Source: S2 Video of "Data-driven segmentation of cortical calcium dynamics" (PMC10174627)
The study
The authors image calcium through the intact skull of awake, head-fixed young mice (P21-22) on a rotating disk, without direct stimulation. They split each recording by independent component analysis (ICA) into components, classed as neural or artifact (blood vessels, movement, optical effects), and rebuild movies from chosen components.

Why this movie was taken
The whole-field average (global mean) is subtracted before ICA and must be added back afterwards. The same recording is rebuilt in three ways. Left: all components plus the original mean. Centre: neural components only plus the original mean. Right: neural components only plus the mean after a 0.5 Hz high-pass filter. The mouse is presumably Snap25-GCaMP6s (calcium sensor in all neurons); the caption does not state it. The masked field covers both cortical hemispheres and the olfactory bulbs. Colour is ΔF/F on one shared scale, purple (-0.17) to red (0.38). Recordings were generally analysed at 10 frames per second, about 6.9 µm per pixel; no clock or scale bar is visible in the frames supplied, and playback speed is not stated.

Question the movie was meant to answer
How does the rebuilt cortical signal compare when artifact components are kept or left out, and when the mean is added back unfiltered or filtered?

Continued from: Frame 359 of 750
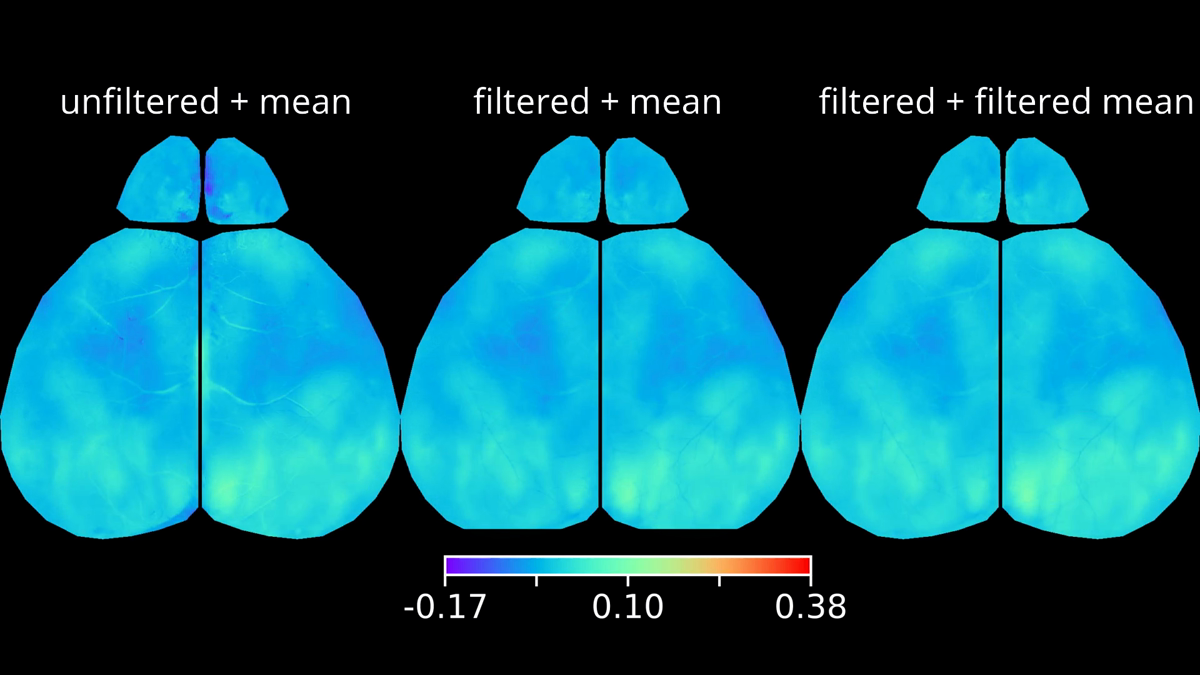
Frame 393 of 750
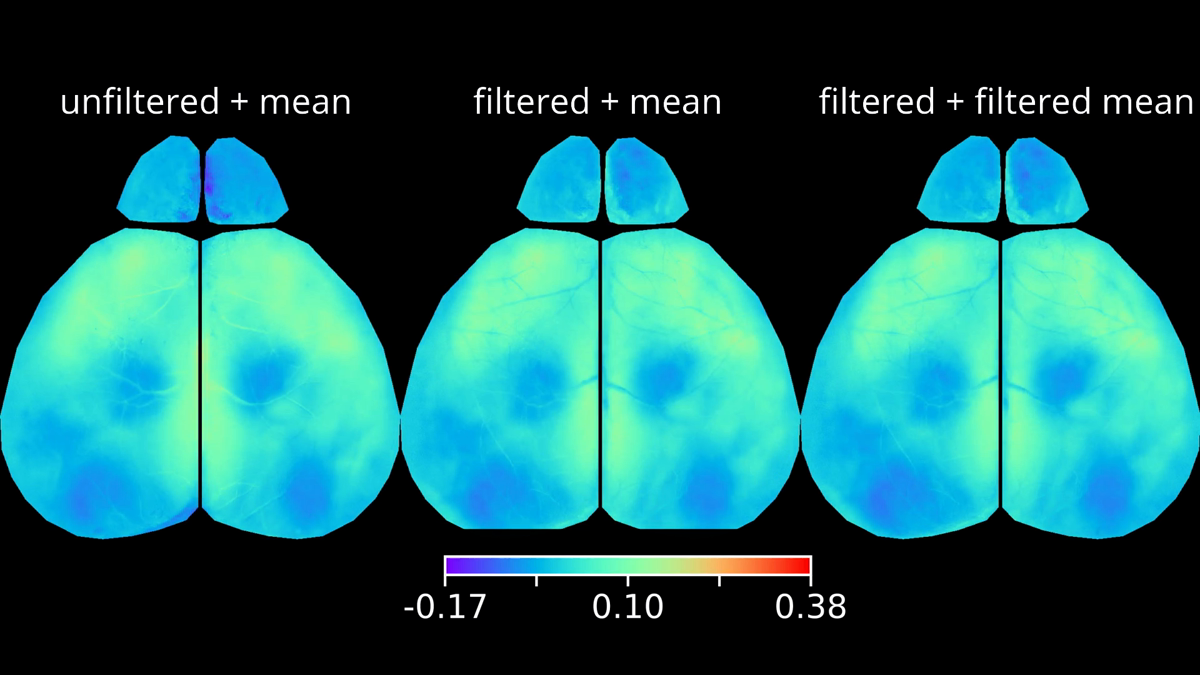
The two hemispheres begin out of step and then converge on a shared pattern: frontal and midline neurons active, visual and sensorimotor cores quiet. First, lateral somatosensory cortex, probably barrel or nearby, rises in one hemisphere alongside its midline frontal strip. The opposite lateral patch reaches similar strength about 0.3 seconds later, perhaps through callosal drive. The sensorimotor area that had begun to fill deepens again within about 0.2 seconds, while its partner returns to baseline for roughly a quarter of a second before falling as well.

Areas around primary visual cortex, probably higher visual and retrosplenial, then activate in one hemisphere while the core stays low. In the last half second, lateral somatosensory, frontal and finally retrosplenial cortex rise on both sides. The paired sensorimotor lows become compact islands in this active tissue, suggesting area-specific withdrawal of drive or inhibition.

All three rebuilds keep the sequence. Without artifact components, vessels stand out darker against active frontal cortex, so their absorption is not fully removed. The slow mean stays near zero, ending slightly above it.

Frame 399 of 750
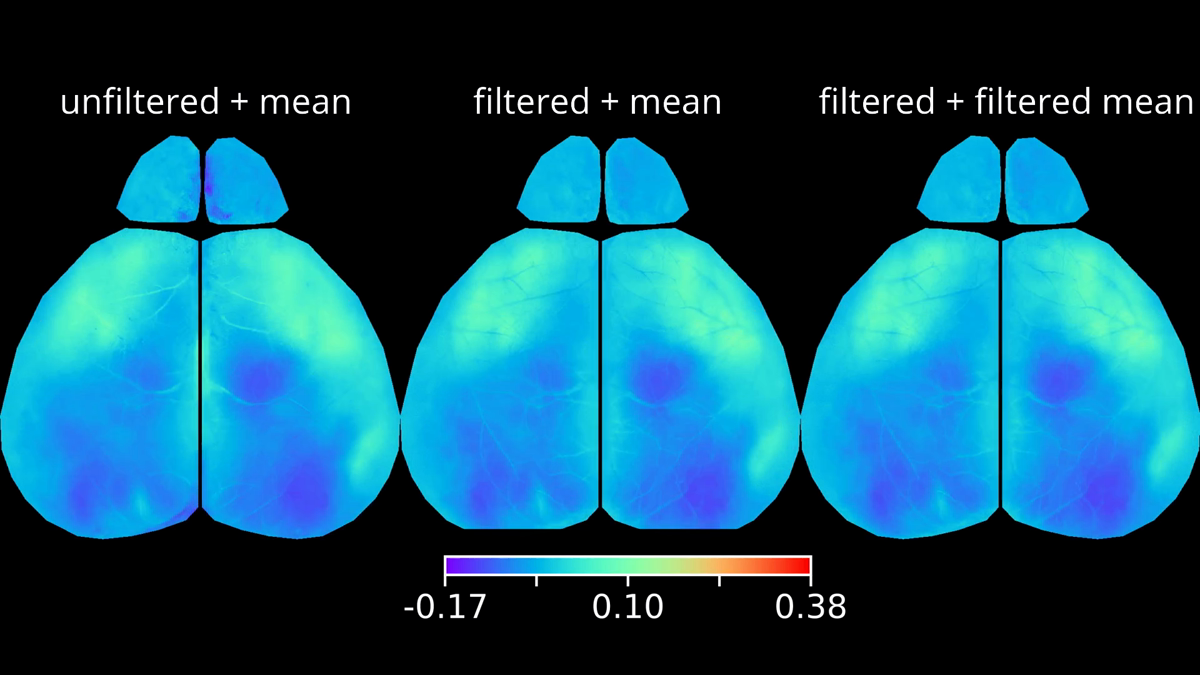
Retrosplenial and midline frontal neurons lose their shared excitation, leaving lateral frontal and somatosensory cortex as the main active territory. Retrosplenial signal drops first, by about 0.05 ΔF/F within 0.1 seconds. Over the next 0.1-0.15 seconds the low spreads across posterior cortex, joining the visual and sensorimotor lows, while the frontal-lateral areas hold briefly and then fade. One hemisphere's sensorimotor and visual cores deepen most; its partner's sensorimotor island blurs mainly because the surrounding tissue falls to meet it.

Two local groups of neurons oppose the decline: a far-lateral posterior patch, perhaps auditory or temporal association cortex, holds its signal in one hemisphere as its surroundings fall, and a small focus appears within the other's medial visual cortex. Probably shared drive is withdrawn while local inputs continue.

All three rebuilds show this fall almost equally, so it is too fast for the high-pass to remove and the slow mean stays near zero. The speed argues against blood volume, but it is also fast for GCaMP6s clearance, so falling background activity, not just the end of one burst, probably contributes. Without artifact components, vessels look dark over active frontal cortex but pale over quiet posterior cortex, again consistent with masking.

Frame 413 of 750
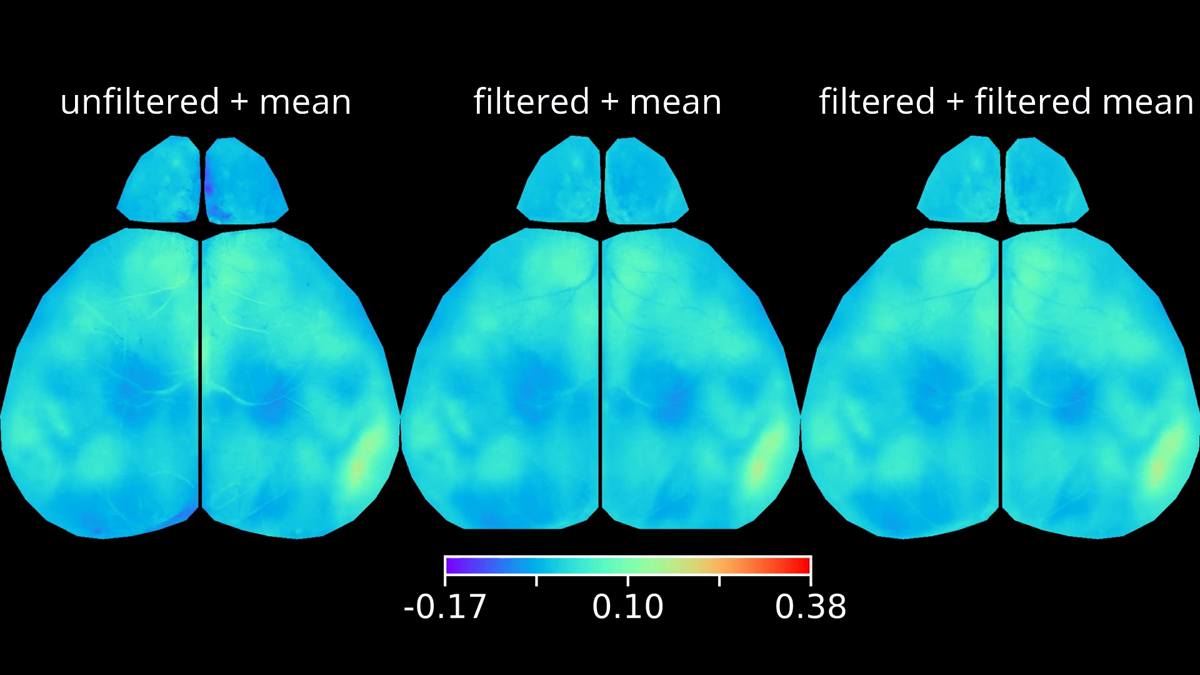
Posterior cortex re-excites in both hemispheres, and one far-lateral area, probably auditory or temporal association cortex, produces the strongest local response. The small visual focus noted earlier first spreads locally while the opposite sensorimotor area reaches its deepest low. Within about 0.2 seconds, higher visual, retrosplenial and midline frontal neurons rise together, suggesting shared excitatory drive. The sensorimotor areas remain low islands, so that drive apparently bypasses them or they are inhibited; the deeper low then fills gradually.

The lateral patch surges with the rebound, peaks about 0.1 seconds after it at nearly 0.17 ΔF/F, holds and then decays. Its partner shows no comparable surge, suggesting one-sided input, although the counterpart could lie partly outside the mask. One visual core quietens again, then posterior and midline activity weakens as medial frontal cortex rises.

All three rebuilds keep the fast rebound, favouring neuronal calcium over slower blood volume, and the slow mean stays near zero. The midline signal is stronger with artifact components kept, so the sinus probably adds to cingulate or retrosplenial activity there.

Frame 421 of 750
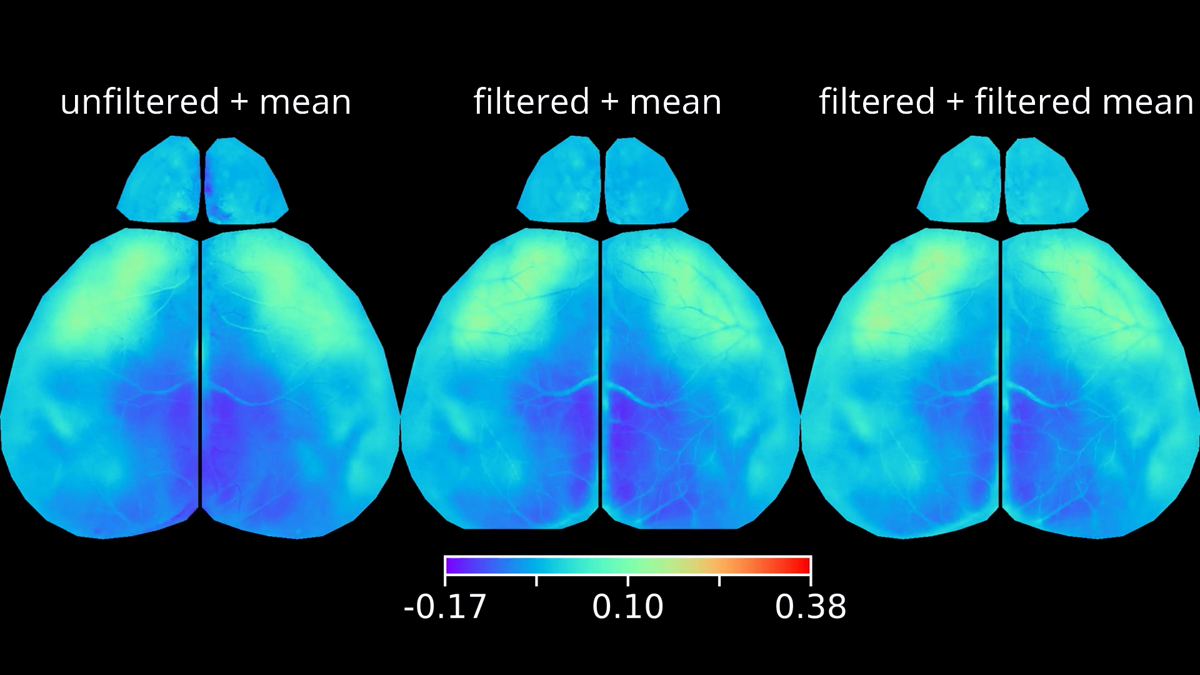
Cortical activity splits along a front-to-back axis: anterolateral frontal neurons, probably motor and neighbouring mouth or forelimb somatosensory cortex, activate in both hemispheres while retrosplenial cortex falls into a deep low. The sensorimotor islands deepen first, within about 0.1 seconds, as the frontal rise begins. Over the next 0.2 seconds the low spreads to the midline and back along retrosplenial cortex, becoming deepest there, slightly more so in one hemisphere. Near-synchronous onset suggests shared thalamic or callosal drive to frontal cortex, with excitation withdrawn or inhibition imposed posteromedially. The midline frontal strip also quietens, so motor subregions separate.

The far-lateral patch keeps decaying, consistent with GCaMP6s clearance after a brief one-sided input, while the olfactory bulbs barely change.

All three rebuilds keep the split, and its speed favours neuronal calcium. Neural-only vessels again look dark over active frontal cortex and pale over quiet posterior cortex. The original-mean version sits slightly below the high-passed one, so the slow mean has dipped below zero.

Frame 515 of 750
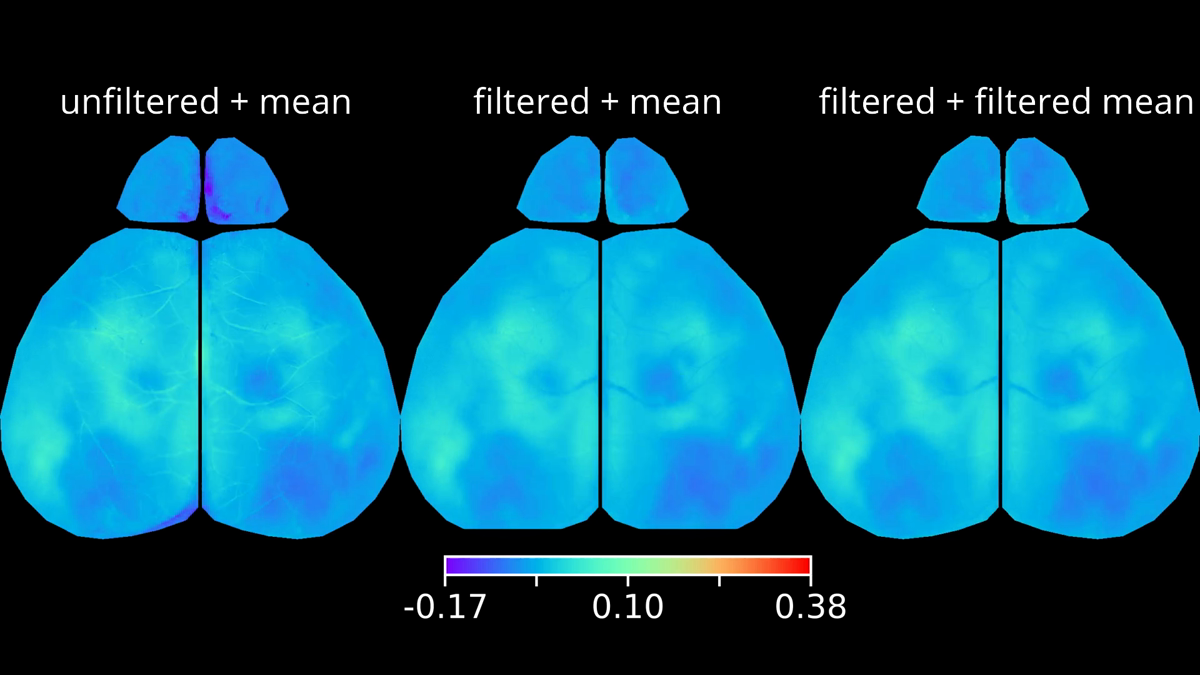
Visual and lateral somatosensory cortex become active in turn as the frontal surge collapses. Within about 0.3 seconds small posterior-lateral visual foci appear on both sides; matching lateral somatosensory patches, probably barrel, follow by 0.5 seconds, and the visual foci strengthen again by 0.7 seconds, suggesting shared thalamic or callosal drive. One hemisphere's somatosensory activity then extends medially while its partner weakens. Frontal cortex next falls into a deep bilateral low as midline and visual neurons recover, reversing the earlier front-to-back split. During this low the far-lateral area that surged before activates again, reaching about 0.1 ΔF/F, with a weaker rise in its counterpart.

Lateral somatosensory cortex later re-excites with small paired medial frontal areas, probably secondary motor, and paired retrosplenial patches follow as it fades. Small foci then appear behind the sensorimotor areas, stronger in one hemisphere. Now these areas are low islands within weakly active tissue, and visual cortex is quiet again.

All three rebuilds keep this sequence, but the slow mean stays negative for about 3.5 seconds before nearing zero. In the last 0.4 seconds the original-mean rebuilds rise while the high-passed one falls, so filtering can reverse an apparent global change. The olfactory vessel's low remains confined to the full rebuild.

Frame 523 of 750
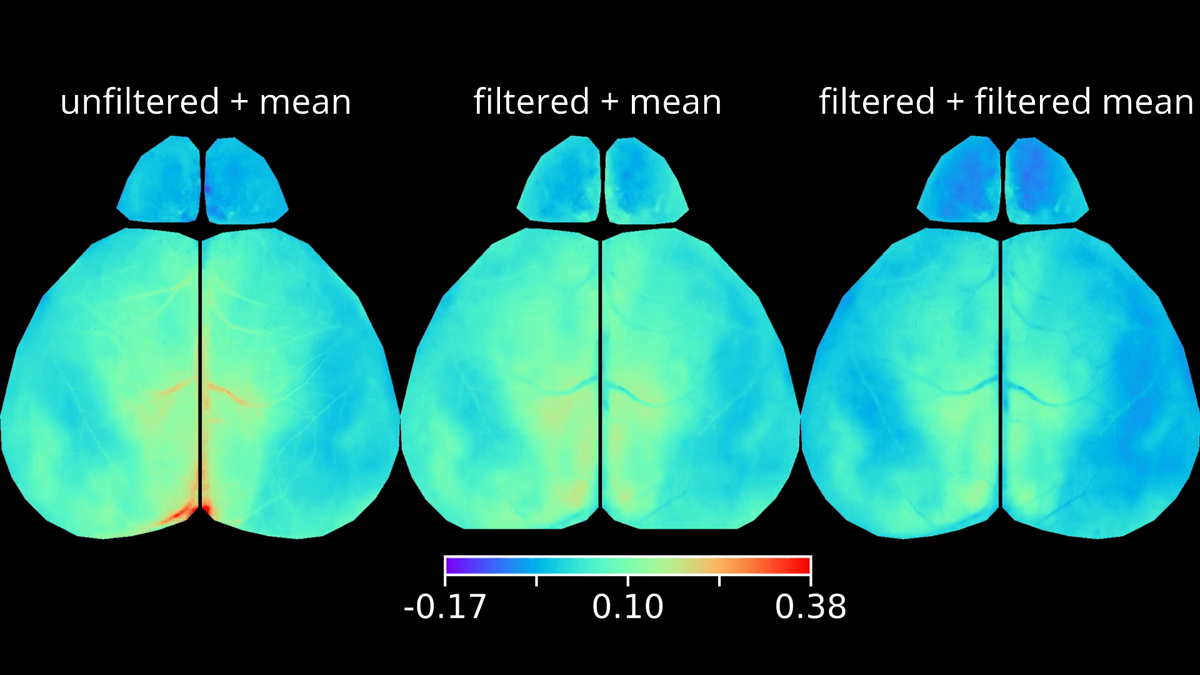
Retrosplenial and medial parietal neurons activate together in both hemispheres, and the low sensorimotor islands disappear into a broad, cortex-wide rise. The rise starts medially and fills the islands within about 0.2 seconds. It then strengthens along the posterior midline, while the visual lows shrink and lateral somatosensory cortex stays comparatively low. This bilateral medial recruitment suggests shared thalamic or callosal drive, perhaps with arousal or movement, though behaviour is not shown. The olfactory bulbs take little part.

The retrosplenial rise survives artifact removal, but the posterior sinus flips from low to the highest signal only in the full rebuild. The sinus barely changes as the tissue begins rising, then switches within about 0.2 seconds, so brain movement or a vascular shift probably accompanies neural activation. In other awake mice, apparent fluorescence of an activity-independent protein also rises when running starts, as vessels constrict (PMC12119086). Major veins remain dark in the neural-only versions.

The original-mean rebuilds rise well above the high-passed one, so the slow mean is now positive; filtering keeps the medial activation but makes lateral cortex and bulbs look quieter.

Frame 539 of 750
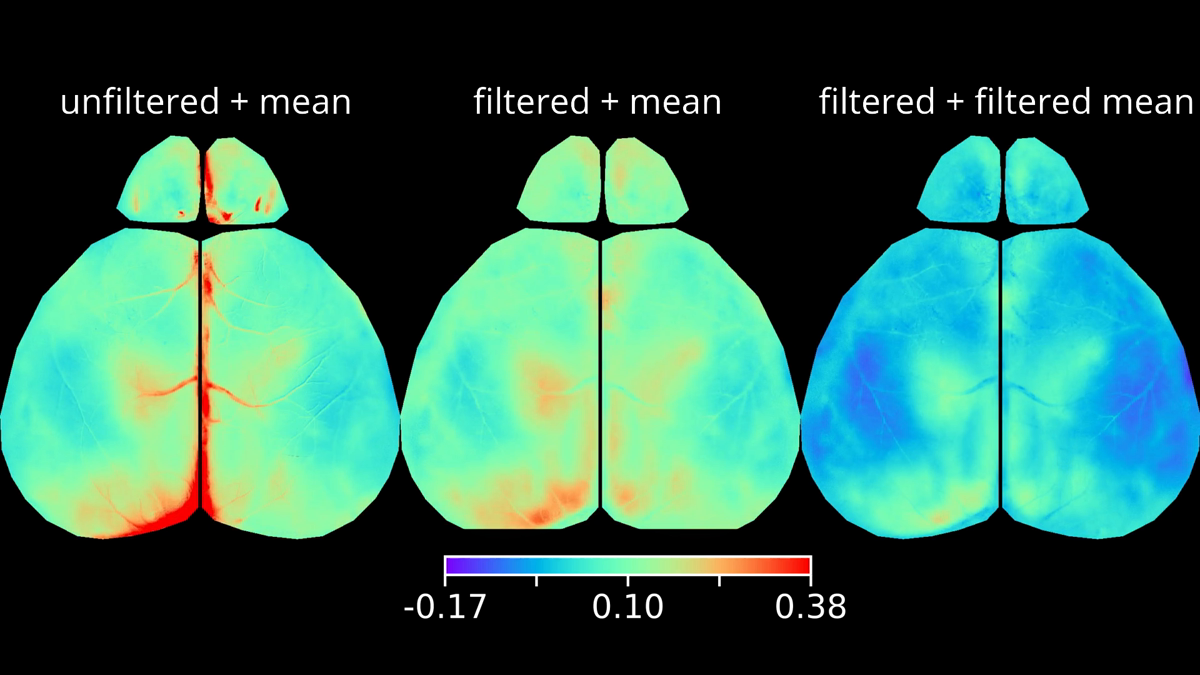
Sensorimotor neurons emerge as distinct patches while visual cortex activates strongly in one hemisphere. Over about 0.6 seconds, posterior visual and retrosplenial foci strengthen first. The paired medial patches, probably limb or trunk cortex, then stand out; one is compact and stronger, its partner extends forward and laterally. A midline frontal focus, perhaps cingulate or secondary motor cortex, joins last. Lateral somatosensory cortex, probably barrel, stays comparatively low. This resembles the opening state, so it probably recurs with movement or arousal; in other mouse studies, locomotion raises activity in motor, retrosplenial and sensory cortex (reviewed in PMC11209646).

The activity survives artifact removal, but blood or movement signals flare along the whole midline sinus and in the olfactory vessels only in the full rebuild. The frontal and posterior foci border that sinus, so residual leakage may inflate them.

The slow mean climbs to about 0.11. In the original-mean rebuilds the bulbs rise faster than cortex, by 0.13, even without artifact components, and lateral cortex rises only slightly. High-passing makes lateral and frontal cortex appear to fall.

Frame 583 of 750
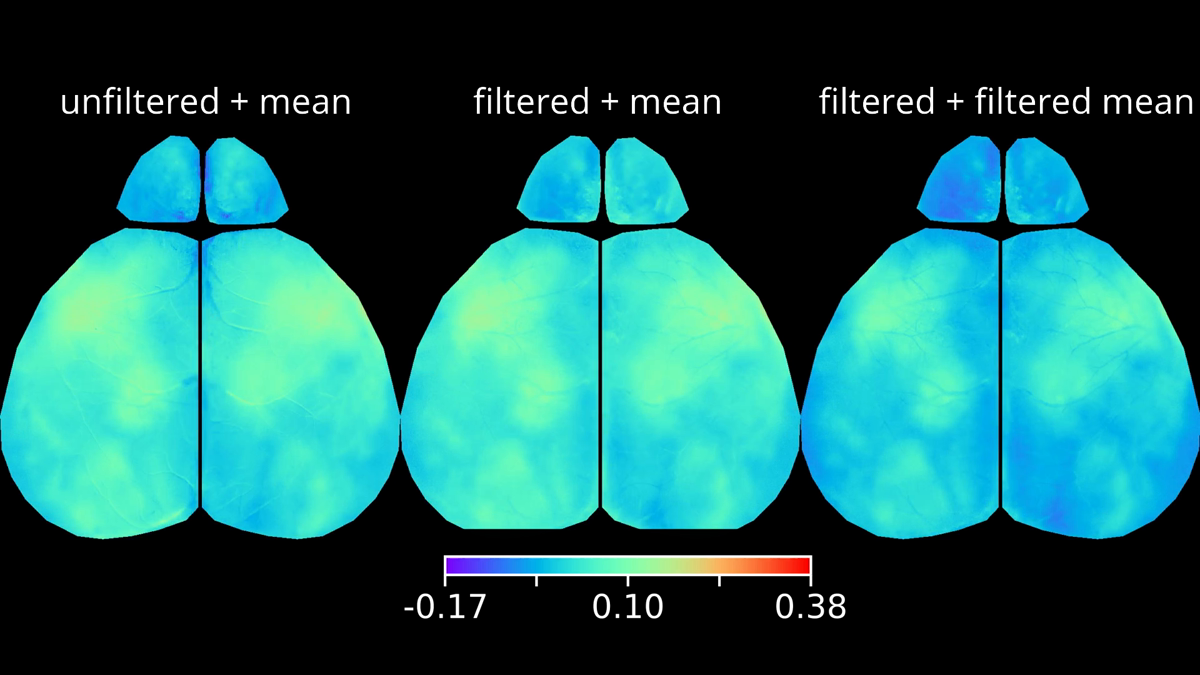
The sensorimotor neurons reach their strongest response of this episode, then activity passes to anterolateral frontal cortex. Their paired patches surge after the posterior foci begin to weaken, peak about 0.8 seconds into the interval, stronger in one hemisphere, and fade over the next second, with weak patches still present. Visual activity shifts meanwhile: the initially dominant hemisphere quietens as its partner's focus strengthens. Midline frontal activity ends earlier, and the lateral somatosensory lows fill. The olfactory bulbs stay high, peak about 0.3 seconds before the sensorimotor patches and then fall to near zero.

Retrosplenial neurons then drop sharply on both sides while the sensorimotor patches fade, and partly recover within about 0.3 seconds. This resembles the first episode's sequence, so it may be a recurring network pattern. The brief dip favours withdrawn excitation or inhibition over slow blood-volume change, though flow beside the sinus could contribute.

In the full rebuild, sinus and olfactory vessel signals collapse before the sensorimotor patches disappear, separating them from the neural response. The original-mean rebuilds sink toward the high-passed one as the slow mean falls, remaining slightly positive; high-passing understates the sensorimotor peak.

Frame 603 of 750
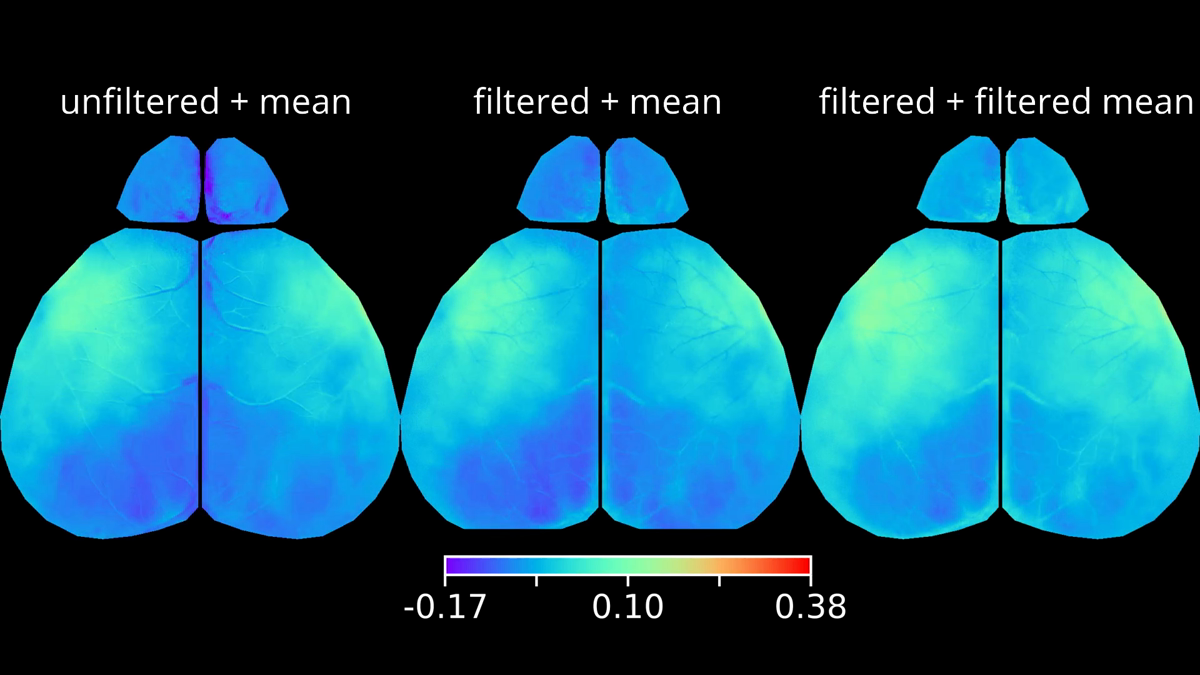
Posterior cortex loses its excitation in both hemispheres while anterolateral frontal neurons stay active, renewing the front-to-back split. Retrosplenial cortex dips first on both sides, then largely refills except for its posterior ends, within about half a second of the start. Visual cortex then diverges. One hemisphere's low spreads laterally, while its partner keeps elongated bands around a quieter core, probably higher visual areas bordering primary visual cortex. Those bands fade over roughly the next 0.2-0.3 seconds, and the low extends across retrosplenial and visual cortex, so local drive probably delays the loss in one hemisphere. The sensorimotor patches, still present at the start, also disappear.

All three rebuilds keep this sequence, favouring withdrawn drive or inhibition, though haemoglobin absorption after the earlier activity could deepen the final low. The original-mean rebuilds fall from above the high-passed one to below it, so the slow mean turns negative. High-passing instead makes frontal cortex look steady or slightly stronger in one hemisphere. The low olfactory vessel signal deepens only with artifact components kept.

